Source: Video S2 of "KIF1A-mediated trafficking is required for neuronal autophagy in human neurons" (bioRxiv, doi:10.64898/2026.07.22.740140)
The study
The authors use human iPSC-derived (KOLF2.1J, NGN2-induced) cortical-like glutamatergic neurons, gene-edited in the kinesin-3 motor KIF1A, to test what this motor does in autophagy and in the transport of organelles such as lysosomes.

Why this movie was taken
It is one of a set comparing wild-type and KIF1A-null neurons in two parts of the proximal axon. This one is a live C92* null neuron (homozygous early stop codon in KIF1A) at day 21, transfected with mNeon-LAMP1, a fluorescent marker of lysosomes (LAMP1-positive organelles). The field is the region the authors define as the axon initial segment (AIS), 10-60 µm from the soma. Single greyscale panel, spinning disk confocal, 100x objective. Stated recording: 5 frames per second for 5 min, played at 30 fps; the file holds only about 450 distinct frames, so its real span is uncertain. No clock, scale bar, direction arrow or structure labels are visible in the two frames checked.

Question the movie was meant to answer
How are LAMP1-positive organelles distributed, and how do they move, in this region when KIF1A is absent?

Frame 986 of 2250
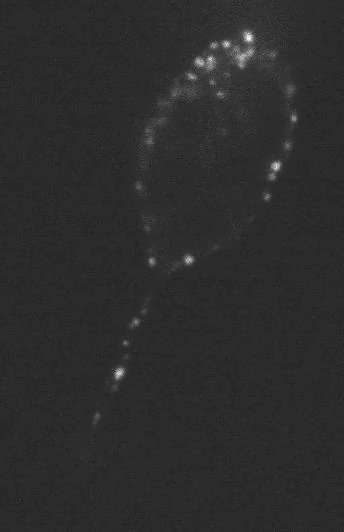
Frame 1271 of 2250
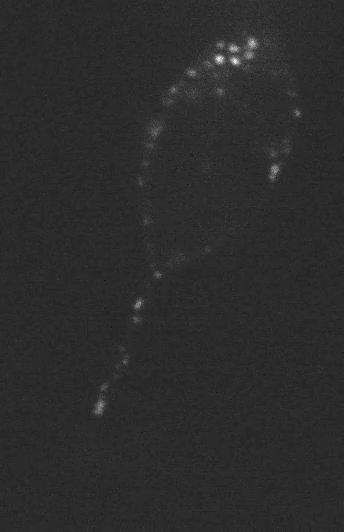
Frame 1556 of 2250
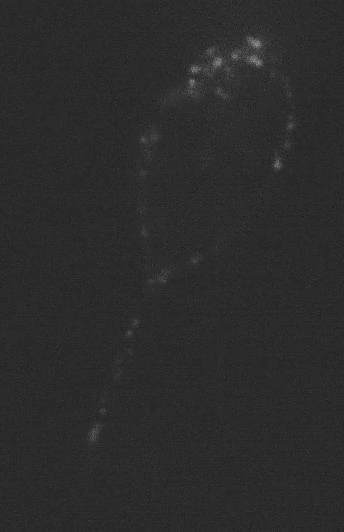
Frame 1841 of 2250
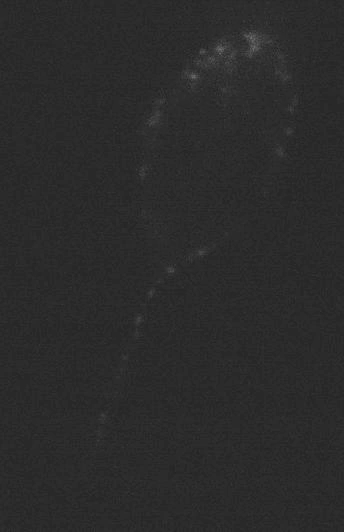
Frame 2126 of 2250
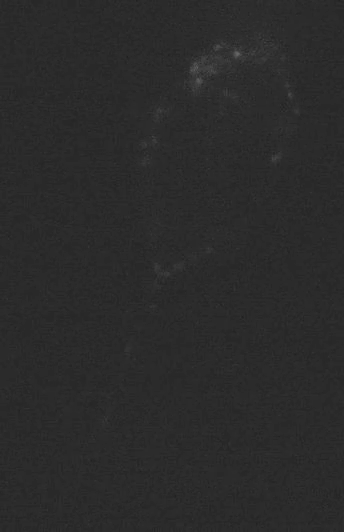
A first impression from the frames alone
The body that runs back to the soma may be a resident distal body, not the large body that left the soma. The notes read one large LAMP1 body as leaving the exit cluster, advancing in steps and returning in one run (1589-1690). However, a bright body or its haze already lies at the far end of the visible neurite long before the large body gets there. It is sharp in frames 56 and 770, when focus reaches that depth, and hazy in frames 1, 46, 101 and 385. The haze seen there in 1348-1556, just after the large body blurs, lies at nearly the same place. The body that sharpens at 1604 and then runs inward could therefore be this resident, or an arrival from farther out. This matters because 'outward progress lost in one reversal' and 'retrograde return of a distal organelle' are different biology. The shared position is seen in the frames. The change of identity is inference.

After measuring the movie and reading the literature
Returning organelle is probably the one that left
In the one event seen, in one nerve cell lacking the motor KIF1A, the large lysosome-like body that runs back to the cell body is more likely the one that travelled out earlier than a body already waiting farther out, though part of the path was out of focus and a swap of the two cannot be excluded.

First, what could not be tested: whether one object persists through the blur. That needs z-stacks or photoconversion in new cells. Everything below is one event in one cell.

The first reader noticed that the far end of the visible neurite held LAMP1 signal before the large body arrived, and asked whether the body that later ran home was this resident. The first half is right; the second is probably wrong.

The resident is real. In 2 of 2 focus excursions bright distal signal appears at s about 187-190 px, the second while the large body is still at s about 62. Otherwise the same place shows haze: side- and bleach-corrected, 3654 early and 3119 just before the encounter.

The large body leaves its second stall at about frame 1257 and blurs at 1305-1309. Distal light rises from 3119 to 7605. The added light sits on the soma side of the resident, drifts from s 183 to 167, sharpens at 1369-1401, blurs, and is sharp at s about 165 from about 1489, well before frame 1604.

The first reader's own refuting test was whether the resident is still present after the run. Distal haze is: 4021-4024 while the sharp body waits, 4421-4587 during the run, 3712 afterwards. It is not optical spill: 8.9 along the axon against 0.7 to the side. That rules out, in effect, the resident simply leaving.

It does not rule out a swap, in which the large body stays and the resident leaves; light would balance. Moving in focus, the runner matches the outgoing body (28,000-31,000 against 30,532). But while waiting it read 16,000-18,000, overlapping the resident's 14,000-19,000, and wider-disc values also overlap. The haze after departure is more proximal and weaker at s190-210, and one stretch (1373-1397) falls below baseline at s185-205; focus shifts could do this, and so could a swap. I therefore give one body going out and back 80% and a swap 13%.

The paper plots the event, unannotated, in Supplemental Fig 2B and does not discuss it. Return of organelles from the AIS is a known kind of behaviour, and proximal LAMP1 organelles move both ways. No motor was imaged, and wild-type tracks also reverse, so nothing here ties the return to KIF1A loss.

A practical point: the neurite leaves focus at about s 170, roughly 11 µm from the soma by inferred scale, so the dark right side of this null kymograph is at least partly optical, not proven absence of lysosomes.

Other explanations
A. The runner is the old resident and nothing replaced it. Against: haze would fall after departure, but stays 3712-4587 against 3119-3363 before. About 2%.
B. Swap: the large body stays as the new haze and the old resident leaves. Light before and after would balance, so flux cannot exclude it, and a check's overlapping in-place brightness and the altered haze shape allow it. Against: the two must pass unseen in the blur, while the added light stays on the soma side. About 13%.
C. Arrival from farther out while the large body moves beyond view. Nothing is traceable past s about 218, so this cannot be seen directly. Against: the added light never returns to baseline in the gaps. About 4%.
D. Identity changed by fusion with the small fast punctum arriving 1269-1301 or splitting off the one leaving 1380-1400. About 1%.
Artefacts: bleaching is corrected, and saturation is absent in most later frames; a focus change alone cannot explain the runs, because other puncta stay put in the same frames. Focus does change the in-place brightness and haze readings.

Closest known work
Nearest: the source preprint itself (PMC13419745; opened by DOI), whose Fig S2B plots the same event. Left as new: only the check that distal material remains after the run, in one event.
PMC4814528 (opened): review of retrieval of organelles from the AIS to the soma by dynein or myosin mechanisms, including NDEL1/LIS1. Same kind of return, mainly for somatodendritic cargo.
PMC5581344 (opened): recruited myosin-V stalls cargo in the AIS without returning it; cites earlier stop-and-reverse vesicles. Engineered cargo.
PMC8302662 (opened): LAMP1 in proximal axons moves both ways, on average 17 anterograde and 15 retrograde per control neuron. Not KIF1A-null, no single-organelle identity.
PMC13734103 (opened, passages only): KIF1A-driven lysosome entry limited at the AIS. No such return in the passages read.
PMC9718525 (not opened; search abstract): LAMP1 organelles move both ways in axons in vivo.

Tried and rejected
Flux conservation through the blur: rejected as an identity test because defocused light is lost. Brightness matching: kept as weak evidence only, because in-place readings overlap the resident's. Whole-window flux without side correction: replaced, because bleach division inflates the off-axis floor, 1534 to 2182. Halo as the source of the haze: rejected. Other movies as controls: made into kymographs, no comparable resident. Repeated images: no near-duplicate steps among 563 kept frames, so the 'about 450 distinct images' note was not supported, although compression noise could hide repeats.

